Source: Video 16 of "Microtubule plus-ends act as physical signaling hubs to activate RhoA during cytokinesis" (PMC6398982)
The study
The authors use live TIRF microscopy of dividing Drosophila S2 cells, flattened on concanavalin A-coated glass, to study how cytokinesis regulators and microtubules relate to RhoA activity at the cell cortex.

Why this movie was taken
It is a drug wash-in experiment. One cell expresses MKLP1-EGFP (green; a kinesin-6 subunit of the centralspindlin complex) and TagRFP-T-Rhotekin (red; reporter of active, GTP-bound RhoA). Microtubules are not labelled. The Aurora B kinase inhibitor Binucleine 2 (40 µM in the methods) is added by medium exchange between 04:48 and 06:30; a label marks its addition. Layout: top left MKLP1, top right Rhotekin, bottom left merge, bottom right clock (min:s). TIRF shows only the part of the cell close to the glass. Frames are 5 s apart after anaphase onset; the clock runs from 00:00 to 10:55, and it is not stated whether 00:00 is anaphase onset. Scale bar 5 µm.

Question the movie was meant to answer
Does inhibiting Aurora B kinase during cell division affect where MKLP1 and active RhoA are found, and if so, how and when?

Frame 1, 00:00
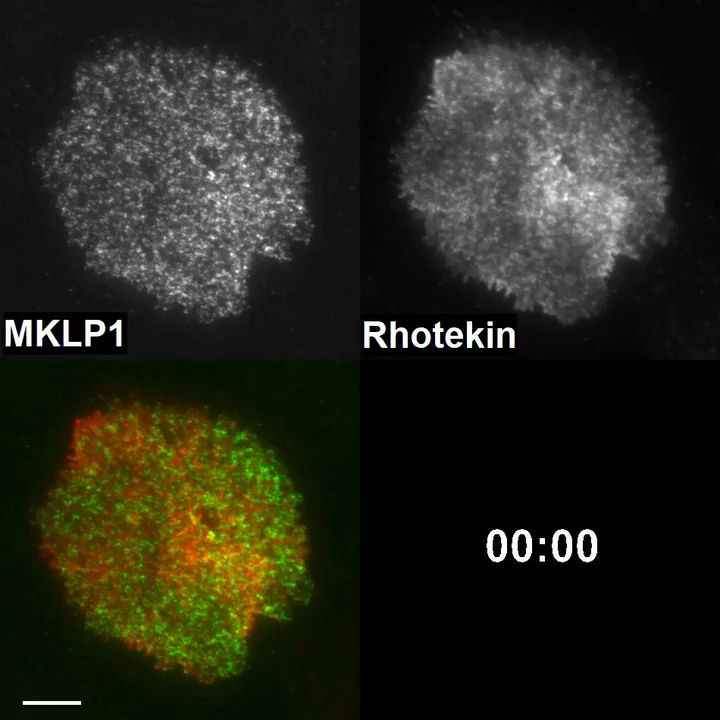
The dividing S2 cell must build its contractile ring midway between the separating chromosomes, and RhoA decides where. At the cortex the GEF Pebble (Ect2) loads RhoA with GTP, and active RhoA then drives formin-based actin assembly and myosin II contraction. Centralspindlin, made of the kinesin-6 MKLP1 and RacGAP50C, is thought to activate Pebble. Its motor carries it toward microtubule plus ends (PMC4838857), and in other systems Aurora B promotes its clustering and membrane association. Inhibiting Aurora B partway through division asks whether the kinase is needed to maintain centralspindlin and RhoA activity at the cortex, or only to establish them.

At this moment the cell has not yet focused its division signal. MKLP1 lies in small puncta over the whole adherent cortex, with no sharp equatorial band and only one or two brighter spots near the centre. Rhotekin is also widespread but already uneven: a broad, diffuse zone of stronger signal runs from the cell centre to a notch in its margin, with another patch at a far edge. MKLP1 is stronger in the same central zone, by a similar factor (about 1.8-fold over the opposite interior cortex, against 1.65-fold for Rhotekin). Closer membrane contact with the glass would raise both together, so the zone is weak evidence for early RhoA activation. The margin shows no clear furrow. This suits a cell near anaphase onset, before drug addition.

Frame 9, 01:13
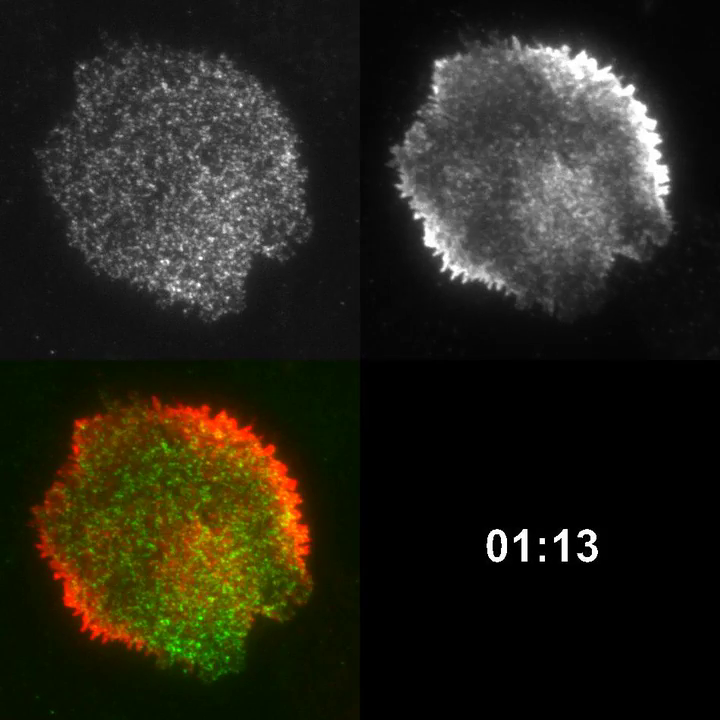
The cell has switched on RhoA strongly at its edge, probably as it enters anaphase. Rhotekin begins to build up along the margin by 00:30, then rises steeply by 01:00 into two broad arcs on opposite sides of the cell. The margin between them stays much weaker, especially at the notched lobe. This pairing suits the two sides of a wide future furrow zone, though without labelled chromosomes or microtubules the division axis is a guess.

MKLP1 remains scattered puncta with no matching arcs, so closer contact with the glass alone is an unlikely cause of the Rhotekin rise. RhoA activation apparently does not wait for a visible build-up of centralspindlin here; a little dispersed centralspindlin may be enough to activate Pebble, or another input may act first. The outline has barely moved, so contraction has yet to follow.

The central Rhotekin zone noted earlier has faded relative to the margin, which weakens its reading as the emerging furrow site.

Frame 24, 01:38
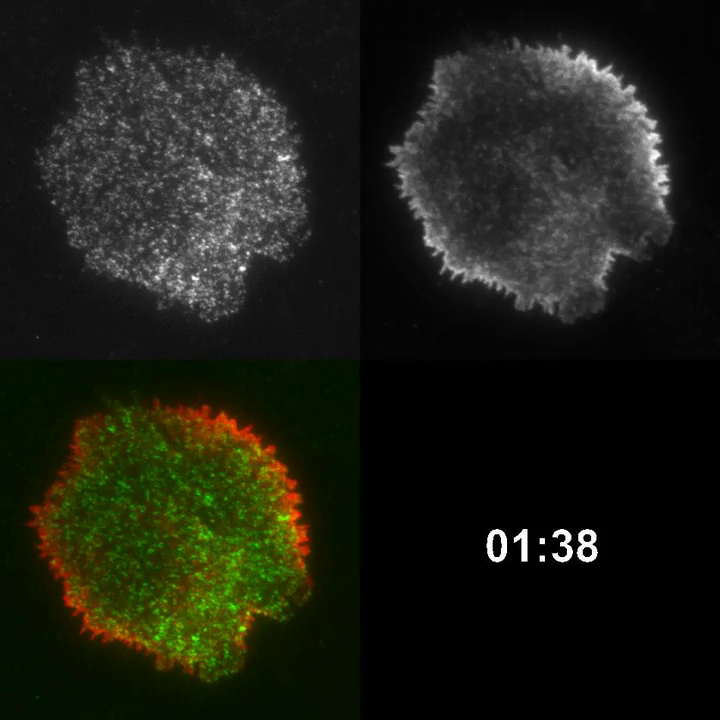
The cell's early RhoA activity is spreading around its margin rather than narrowing to two furrow sites. From about 01:23 Rhotekin appears along the notch and lower lobe, which were weak before, and it also rises at the pointed edge and along the lower margin, while the two strong arcs slip back slightly. They still lead, but by 01:33 an uneven rim encircles most of the cell. This weakens my earlier reading of the arcs as the two sides of a future furrow; they may instead have been the strongest parts of a broad activation that has not yet been focused.

In the last 5 s Rhotekin dims by about a third at edge and interior alike, while MKLP1 holds steady. RhoA inactivation by GAPs would hardly take the same fraction from every region at once, so this step is probably an imaging fluctuation in the Rhotekin channel.

MKLP1 still covers the cortex as puncta, with a few brighter spots now at the arc-bearing margin and near the notch. These could be the first centralspindlin clusters, perhaps at microtubule plus ends, but they are too few and too new to call recruitment. The outline is stable, so no furrow has begun, and the drug is still minutes away.

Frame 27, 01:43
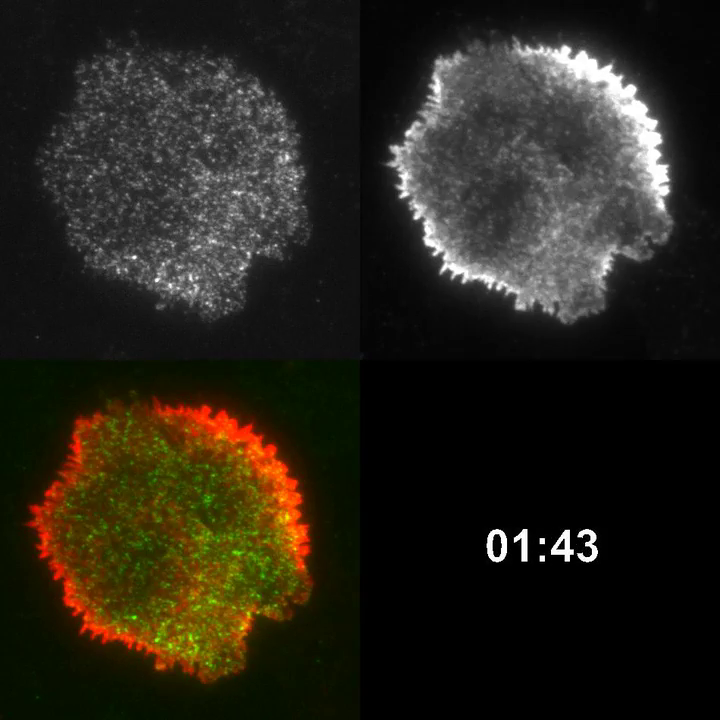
The cell is adding RhoA activity along its lower margin and lobe, beneath a larger step that is probably not biological. Rhotekin brightens across the whole adherent cortex, at the rim and in the interior alike, in effect reversing the previous step down. Real activation by Pebble would be expected to build locally, so a fluctuation in the Rhotekin channel is likelier, especially as MKLP1 does not brighten with it.

The comparison with 01:33, before the dip, is more informative. The interior and upper margin are back where they were and the arcs are 10 to 20% stronger, but the lower margin and lobe have gained roughly half. Active RhoA is therefore still spreading into the part of the rim that was weak, although the two broad arcs lead clearly and the notch and lobe remain weaker than them.

The brightest MKLP1 spots near the notch and at one arc are gone or reduced, with others in the lower part of the cell. Centralspindlin therefore has no stable clusters at the RhoA-rich margin yet, and the steady outline shows no furrowing.

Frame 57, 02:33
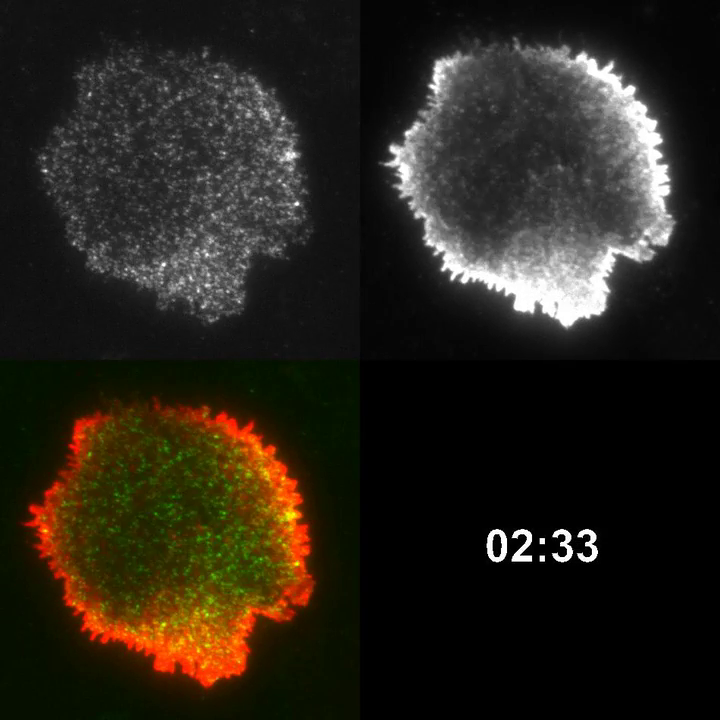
The cell is shifting RhoA activity from its interior cortex to its periphery, and the lower lobe beside the notch has become a strong RhoA site. Rhotekin there rises steadily, and by 02:33 it saturates the lobe's edge and grades inward. The interior darkens meanwhile, so this is local redistribution rather than another channel-wide fluctuation. GAPs may be inactivating interior RhoA, or a limited reporter pool may be drawn to the rim. MKLP1 dims over the same interior by a similar fraction, about a third in the darkest part, though its puncta remain. Partial lift-off from the glass could therefore contribute to the interior loss, but not to the gain at the lobe, where MKLP1 does not rise.

Centralspindlin now forms its first lasting cluster: an MKLP1 spot appears by about 01:58 on the arc opposite the cell's pointed edge and remains, with a second small spot nearby by 02:33. They lie where RhoA was already active, so they may reinforce it but did not visibly start it. The lobe gains no comparable MKLP1, although its puncta were already dense. RhoA still forms a broad ring, without furrowing, before any drug.

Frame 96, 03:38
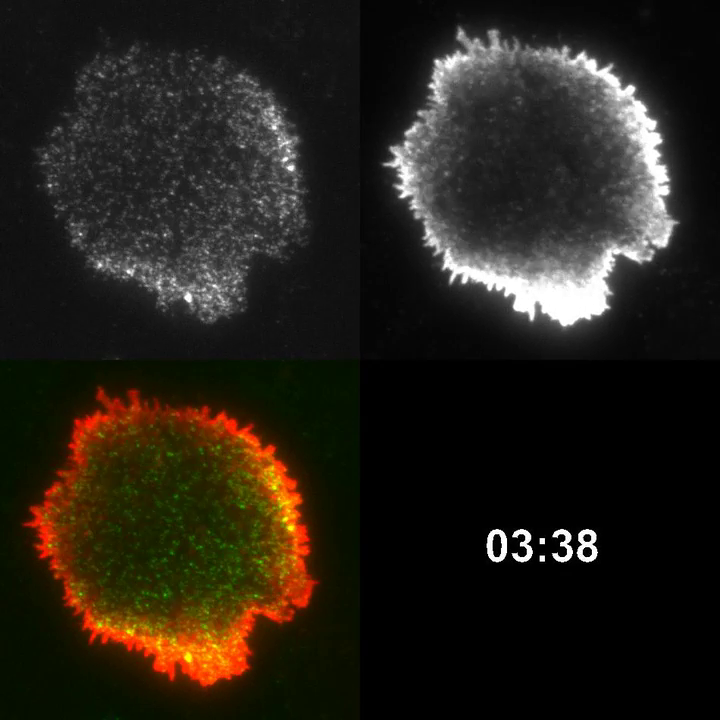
The cell is now concentrating centralspindlin where RhoA is already most active. MKLP1 spots multiply along the arc opposite the pointed edge, and from about 02:53 to 03:03 a second enriched stretch forms along the lower margin leading into the lobe, with a large cluster there by 03:38. Interior puncta thin out meanwhile but persist. Kinesin-driven transport to microtubule plus ends near the cortex, followed by clustering, would explain this; a brief MKLP1 streak pointing toward the notch at 02:53 hints at a microtubule track, though none is labelled.

Rhotekin continues to retreat from the interior, most clearly above the lobe, leaving a steeper peripheral band. The lobe is saturated, so any further RhoA rise there is hidden. Because RhoA preceded these clusters, centralspindlin may be reinforcing it through Pebble, or both may follow a shared microtubule cue.

RhoA still encircles the cell, and neither MKLP1-rich site has furrowed. The kinase inhibitor has not yet been added, so this is the baseline it must perturb.

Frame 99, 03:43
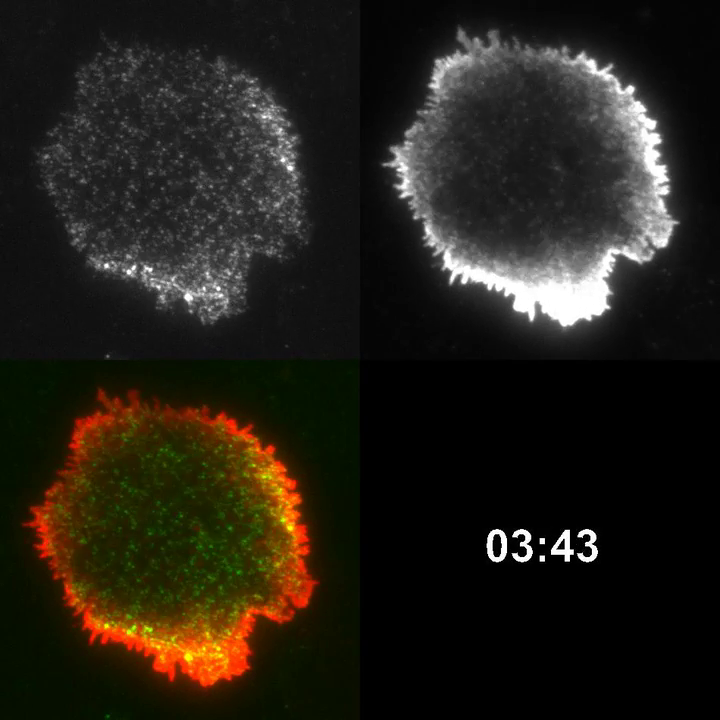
The cell is adding centralspindlin clusters along the lower margin that leads into the lobe. Within these 5 s several bright MKLP1 spots appear there, just inside the Rhotekin-rich edge, and a faint MKLP1 line runs from near them toward the large cluster already in the lobe. Such a line suits kinesin-6 on a microtubule or bundle lying close to the cortex, with the large cluster perhaps at its plus end, although a single frame of unlabelled microtubules cannot show transport or its direction. The speed favours delivery into the TIRF zone or merging of nearby particles over new protein synthesis.

The arc opposite the pointed edge does not gain in step: its brightest spot persists but looks weaker, so clustering seems to be a local process at each site.

Rhotekin dims slightly across the interior and upper rim, a step no larger than earlier channel fluctuations. Active RhoA keeps its peripheral pattern, with no visible response to the new clusters and no furrow yet.

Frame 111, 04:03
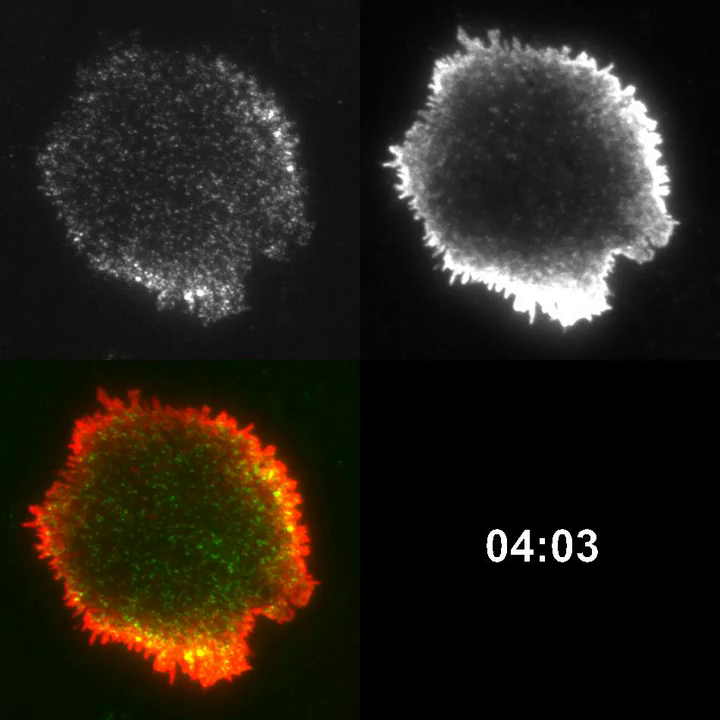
The cell is now building centralspindlin clusters on the arc opposite the pointed edge, which lagged before. MKLP1 brightens there by 03:48, and by 04:03 several distinct spots line the arc, including the long-lived one. Along the lower margin, most of the row of spots from 03:43 is already weaker at 03:48 and largely gone by 04:03, so those spots were transient. The faint line leading to the lobe is not retained either. The large lobe cluster does persist and gains a bright neighbour, and a small spot appears on the margin toward the pointed edge.

Centralspindlin therefore seems to exchange quickly at the cortex, with only some clusters stabilising. Microtubule ends that come and go would explain this, as would particles leaving the TIRF zone.

Active RhoA keeps its broad peripheral band. Rhotekin dims by about a third and recovers across the whole cell from frame to frame, which is probably an imaging fluctuation, and no furrow has formed.

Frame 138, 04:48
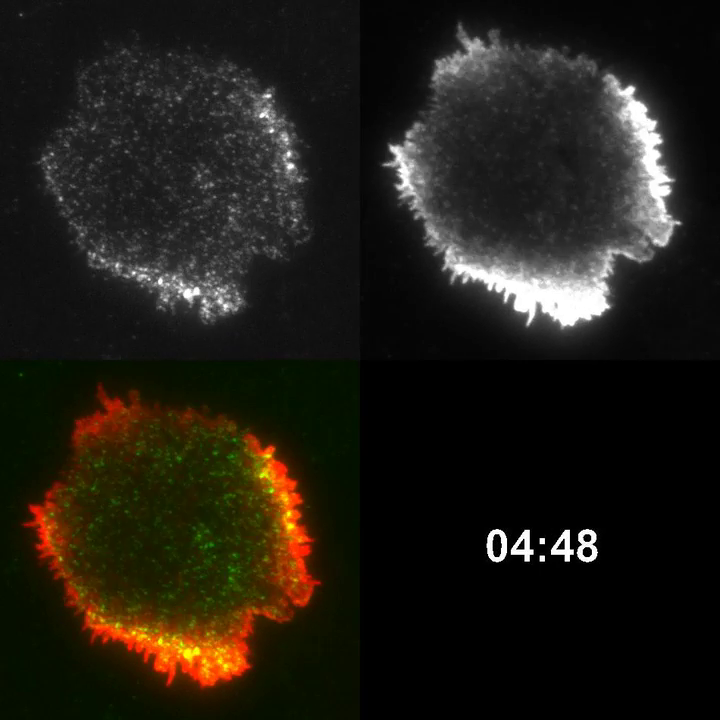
The cell is now confining RhoA activity to the margins where centralspindlin is clustering. Rhotekin weakens progressively along the upper margin and the stretch leading to the pointed edge, clearly by 04:33 and most by 04:48. The arc opposite the pointed edge and the lower margin with its lobe stay intense, so this is not a channel-wide dip. MKLP1 clusters form a fuller row along both strong sites, while only sparse puncta occupy the fading margin. Those puncta still reach that margin, so loss of contact with the glass is unlikely to explain all of the change.

RhoA may be losing GEF input or being inactivated by GAPs where centralspindlin is scarce, while local Pebble activation sustains it elsewhere. The match is incomplete: the pointed edge keeps Rhotekin without comparable MKLP1 clusters.

The two strong sites could be the two sides of a future equator, though they differ from my first pair of arcs. The outline of MKLP1 puncta hardly moves at the fading margin, so its Rhotekin fringe shrinks mostly by dimming and there is no clear furrow. Focusing was therefore under way before the inhibitor was added.

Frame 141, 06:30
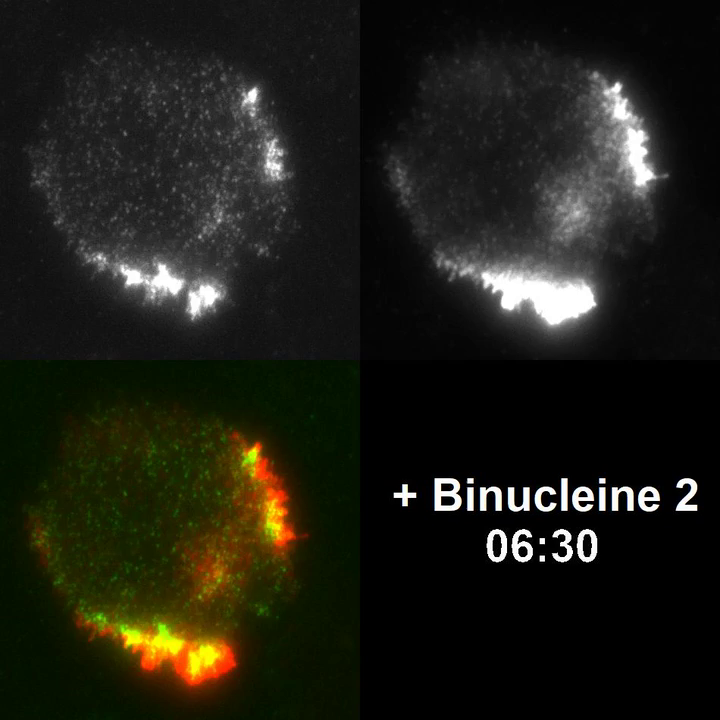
The cell has condensed its broad RhoA ring into two main cortical sites, each now carrying large centralspindlin clusters. MKLP1 forms two big aggregates on the arc opposite the pointed edge and about three along the lower margin and lobe. Rhotekin stays intense there but has largely faded from the upper margin and the pointed edge, so the earlier mismatch at the pointed edge is resolved. Pebble activation near clustered centralspindlin, with GAPs clearing RhoA elsewhere, would explain this.

A diffuse Rhotekin patch with modest MKLP1 enrichment has also appeared on the interior cortex between the two sites. This strengthens the view that they mark opposite sides of an equator, although altered contact with the glass could contribute.

Binucleine 2 went in during this unseen 102 s. Focusing began before it, so most of this probably preceded effective inhibition, but the gap hides the order. The clusters at least survived the medium exchange, with no clear furrow yet; this is the starting point for judging the drug.

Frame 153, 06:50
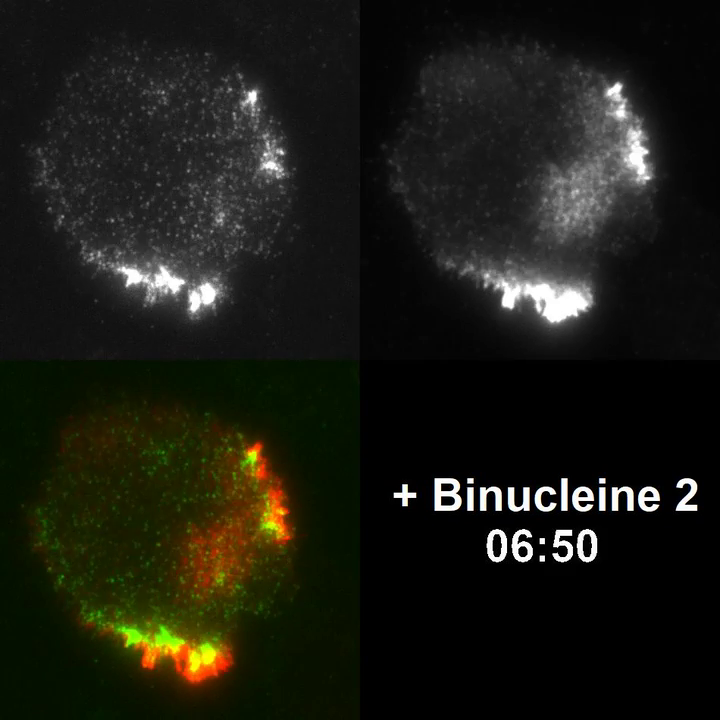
The cell is losing RhoA activity at both centralspindlin-rich margins, plausibly the first effect of Aurora B inhibition. Rhotekin recedes progressively over these 20 s: the saturated area in the lobe shrinks, the lower margin's tail toward the pointed edge fades, and the arc thins. The interior patch does the opposite, brightening by nearly a fifth and spreading toward the arc, so bleaching or a channel-wide dip cannot explain the loss. RhoA at the rim may be turning over through GAPs faster than Pebble can reload it, while activation continues on the interior cortex between the two margins; reporter released from the rim could also bind there.

Centralspindlin changes less evenly. MKLP1 clusters on the arc get smaller and dimmer, but those along the lower margin and lobe mostly persist even as Rhotekin drops beside them. Remaining clusters may therefore activate Pebble less well before they disassemble, although saturation makes the relative timing uncertain.

The interior patch has no large MKLP1 cluster, but its MKLP1 signal stays more than twice that of the opposite interior cortex, so dispersed centralspindlin could sustain it. RhoA loss is not yet global. Without an untreated control, normal remodelling remains possible, and there is still no clear furrow.

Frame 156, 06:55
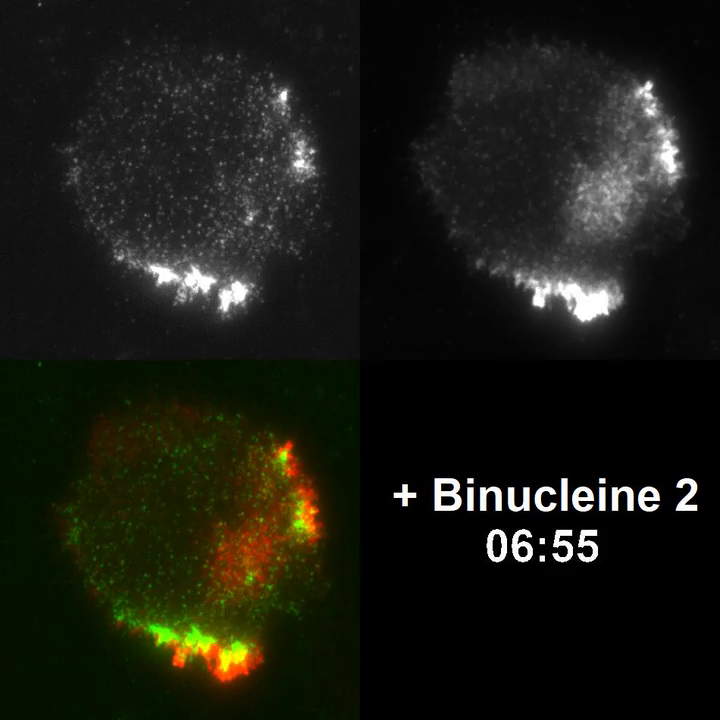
The cell continues to lose RhoA activity from both centralspindlin-rich margins, at much the same pace as before. On the arc opposite the pointed edge, Rhotekin's brightest stretch breaks into smaller pieces. In the lobe, the saturated zone draws back from the side facing the notch. The interior patch keeps its signal and still grades toward the arc, so a general dimming is unlikely. The whole cell is displaced without changing shape, which is a shift of the field, not migration or contraction.

Centralspindlin barely changes: the three MKLP1 clusters along the lower margin persist and the arc clusters are at most slightly dimmer. This modestly supports RhoA output falling before the clusters disassemble, as if Aurora B were needed for their ability to sustain Pebble activation. Five seconds is too short to settle that, and normal remodelling remains possible. A small MKLP1 spot inside the interior patch persists but has not grown, and no furrow has formed.

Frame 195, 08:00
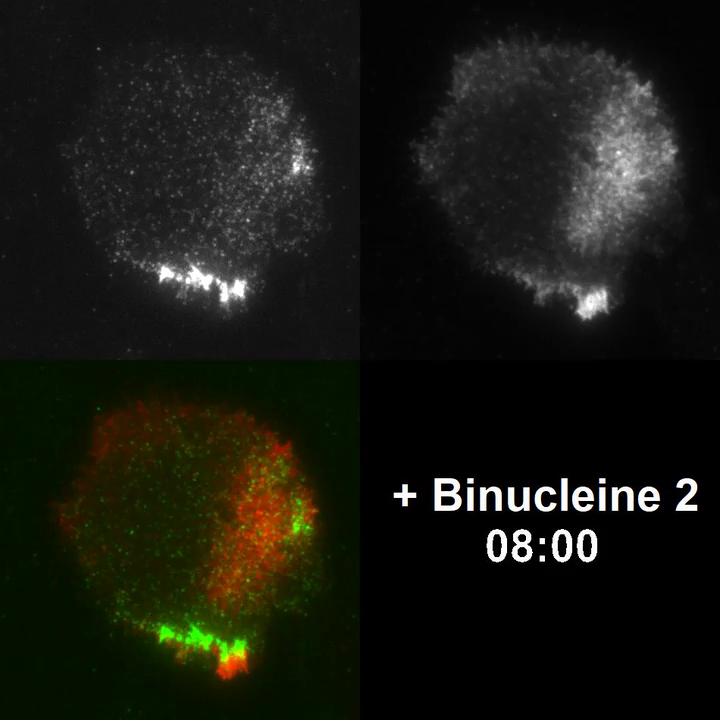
The cell is uncoupling RhoA activity from its marginal centralspindlin clusters, as expected if Aurora B keeps clustered centralspindlin able to activate Pebble. Along the lower margin, Rhotekin fades steadily to a weak rim and the lobe's bright patch shrinks by more than half by 08:00. The three MKLP1 clusters there remain bright but are already about a quarter smaller. This strengthens the case that RhoA output falls before these clusters disassemble, so clustering alone does not sustain it.

The opposite arc behaves differently: its Rhotekin foci dissolve, mostly by 07:35, while its upper MKLP1 cluster disperses by about 07:45 and the lower one dims.

Active RhoA has not vanished. The interior patch strengthens slightly and widens into a diffuse zone reaching the former arc, with no large MKLP1 clusters. MKLP1 puncta do grow denser there, however, until the zone carries about three times the MKLP1 signal of the opposite interior cortex. RhoA and centralspindlin therefore still coincide in this zone, which probably marks the equatorial cortex and seems less sensitive to the drug than the margin. Rhotekin also rises modestly along the upper margin and pointed edge; freed reporter rebinding could contribute. No furrow has formed, and normal remodelling remains unexcluded.

